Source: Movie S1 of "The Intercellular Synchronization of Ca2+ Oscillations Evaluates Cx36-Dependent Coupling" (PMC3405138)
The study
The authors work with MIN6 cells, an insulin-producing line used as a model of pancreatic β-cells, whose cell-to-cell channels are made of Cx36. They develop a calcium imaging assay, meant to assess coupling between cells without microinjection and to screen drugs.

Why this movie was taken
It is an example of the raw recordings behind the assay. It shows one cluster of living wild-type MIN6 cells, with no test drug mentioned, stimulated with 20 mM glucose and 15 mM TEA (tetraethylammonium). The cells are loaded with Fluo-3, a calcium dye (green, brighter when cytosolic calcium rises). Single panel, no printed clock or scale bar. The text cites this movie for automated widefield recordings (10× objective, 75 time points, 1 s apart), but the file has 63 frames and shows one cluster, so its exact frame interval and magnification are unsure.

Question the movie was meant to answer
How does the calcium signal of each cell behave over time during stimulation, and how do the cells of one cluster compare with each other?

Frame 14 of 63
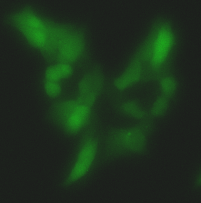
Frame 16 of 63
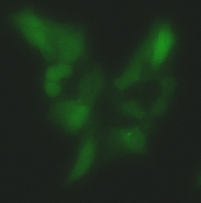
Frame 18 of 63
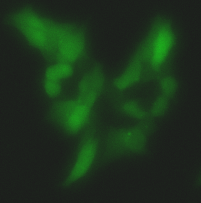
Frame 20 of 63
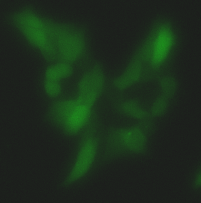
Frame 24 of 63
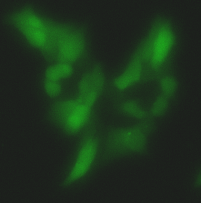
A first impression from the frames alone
A repeating supercycle of about ten frames in which the place of first firing depends on the phase. Three kinds of event recur in order. First comes a stepped rise in which the right side leads the outer left branch (13-14, 23-24, 34-35, 54-55; frame 45 has no visible leader). Next comes a nearly simultaneous rise (18, 28, 38, 59; at 49 the inner neighbour precedes it by one frame). Last comes a partial firing without the outer left branch (20, 30, 41, 52, 63). The apparently shifting leader may therefore be largely predictable from recent firing history, rather than random or set by a fixed pacemaker cell. After a partial firing the groups would recover at different times, so the next rise is staggered; the shared rise would then realign them. This is inference from one short recording with exceptions at 45 and 49.

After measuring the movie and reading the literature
Cell cluster skips every third calcium beat
In one cluster of insulin-producing cells, from frame 14 on, one arm failed to join 5 of the centre's 15 calcium pulses, always every third one, but which cells pulsed first was not reliably tied to that order.

The claim has two halves, and the second did not pass. Event type does not significantly predict which cells fire first (p = 0.08 to 0.16; 8 of 15 events guessed right against 7 for a constant guess), and only 3 of 5 cycles show the full alternation of inner-first and centre-first. No second movie, pacing or coupling block exists to test cause.

The first half holds in this one cluster. For twelve frames the left branch and the centre act almost as one (correlation 0.98); afterwards they part (0.69). From frame 14 the centre fires 15 times. The branch answers 10 and misses 5, every third beat. Automatic detection returns the same order at two thresholds; at the strictest one a centre beat is lost and the order is no longer perfect. The last miss is on the final frame, so four are complete. Counting gives 0.0007 to 0.015 for such order, depending on what is included. Shuffling the branch's own intervals gives 0.0006 from frame 13 but only 0.02 over the whole movie. The pattern is best named 3:2 following.

The groups look coupled: all 10 branch beats fall on centre beats, and no circular shift matches. Misses tend to follow short centre intervals (p = 0.02). Incomplete recovery or a weak junction would fit, but neither was tested. A fixed rest time is not exact: the branch answered at 38 after less rest than when it failed at 63. Three simple models gave no 3:2, though none was shown able to. The partial event also drifts a third of a frame per cycle, so the lock is loose.

On the leader, a separate right-hand rhythm is the likelier reading: the inner cell also precedes a shared event (48) and a partial one (62), and the bright cell stays silent at 28 and 59. One-frame leads sit at the sampling limit and the frame interval is uncertain.

The paper's opened figures and text do not report this. The nearest known result is that leading cells shift between oscillations in islets (PMC11820133); partial waves are also known (PMC5743929). What remains new is the ordered skip in one arm. Against the centre the branch scores 67-72%, at the paper's 70% line for 'synchronous' (inference), so a regular skip could be classed either way. A longer, faster recording of many clusters would decide.

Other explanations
1. Random dropouts of L that happened to fall regularly. For: one cluster, five cycles, pattern noticed before testing, whole-movie p = 0.02, threshold 0.25 breaks the perfect order. Against: order p 0.0007-0.015. About 20%.
2. Independent oscillators near 3:2. For: the P phase drifts 0.34 frame per cycle. Against: 10 of 10 L beats on C beats; no circular shift matches. About 8%.
3. For the leader part: the right-hand group keeps its own rhythm and drifts. For: inner onset also precedes an N event (48) and a P event (62); bright cell silent at 28 and 59 with a private transient at 53-57. Against: 3 of 5 cycles keep the inner-first/centre-first order. About 55%, more likely than history-set leadership.
4. Artefact. Spill, flicker and drift do not explain L flat while C rises. The file has 63 frames against 75 stated, so dropped frames could distort intervals, the 10-frame period and one-frame leads; not testable. About 3% for the skip, more for the leads.
5. Edge cell as an outside driver: period about 8.2 frames; correlation with L -0.12, C 0.04, bright cell 0.34. Not supported.

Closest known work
NEAREST: PMC11820133 (opened, passages). Same: leading beta cells change between oscillations, so no fixed pacemaker. Differs: 3-5 min oscillations in 3D islets; change judged stochastic.
PMC10027448 (opened, passages). Same: fast beta-cell waves, initiators less stable than hubs. Differs: slices; only waves with over 45% of cells analysed, which excludes smaller partial events.
PMC5743929 (opened, passages). Same: waves of different reach, set by neighbours' state and coupling. Differs: size statistics, no ordered skipping.
PMC6624746 (opened, passages): heterogeneity and wave size; brief refractory period after strong stimulation.
PMC3554663 (opened, passages): fast oscillations about 12 s apart synchronised by waves; no skipped beats in passages read.
PMC10557430 (opened, passages): coupled beta-cell model; no n:m locking in passages read.
LEFT AS NEW: only the ordered every-third-beat skip by one arm of one MIN6 cluster, starting after 1:1 firing. 3:2 block and n:m locking are familiar elsewhere (background knowledge, not checked). Ten searches found no such report in beta cells; titles and openings of an open-access subset only.

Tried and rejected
Flicker, drift, saturation, spill as causes of the skip. Independent oscillators by circular shift; random order by shuffle and counting, weaker over the whole movie (p = 0.02). Fixed rest time: overlap at 38 versus 63. Three toy models, none gave 3:2: fixed-rest (other ratios not scored), FitzHugh-Nagumo pair (1:1, 2:1 and unclassified), one-way pulsed unit (2:1 and unclassified). All inconclusive. Edge cell as driver. Event type as leader predictor: p = 0.08-0.16; pooling S and N against P gives p = 0.04 but was chosen afterwards.

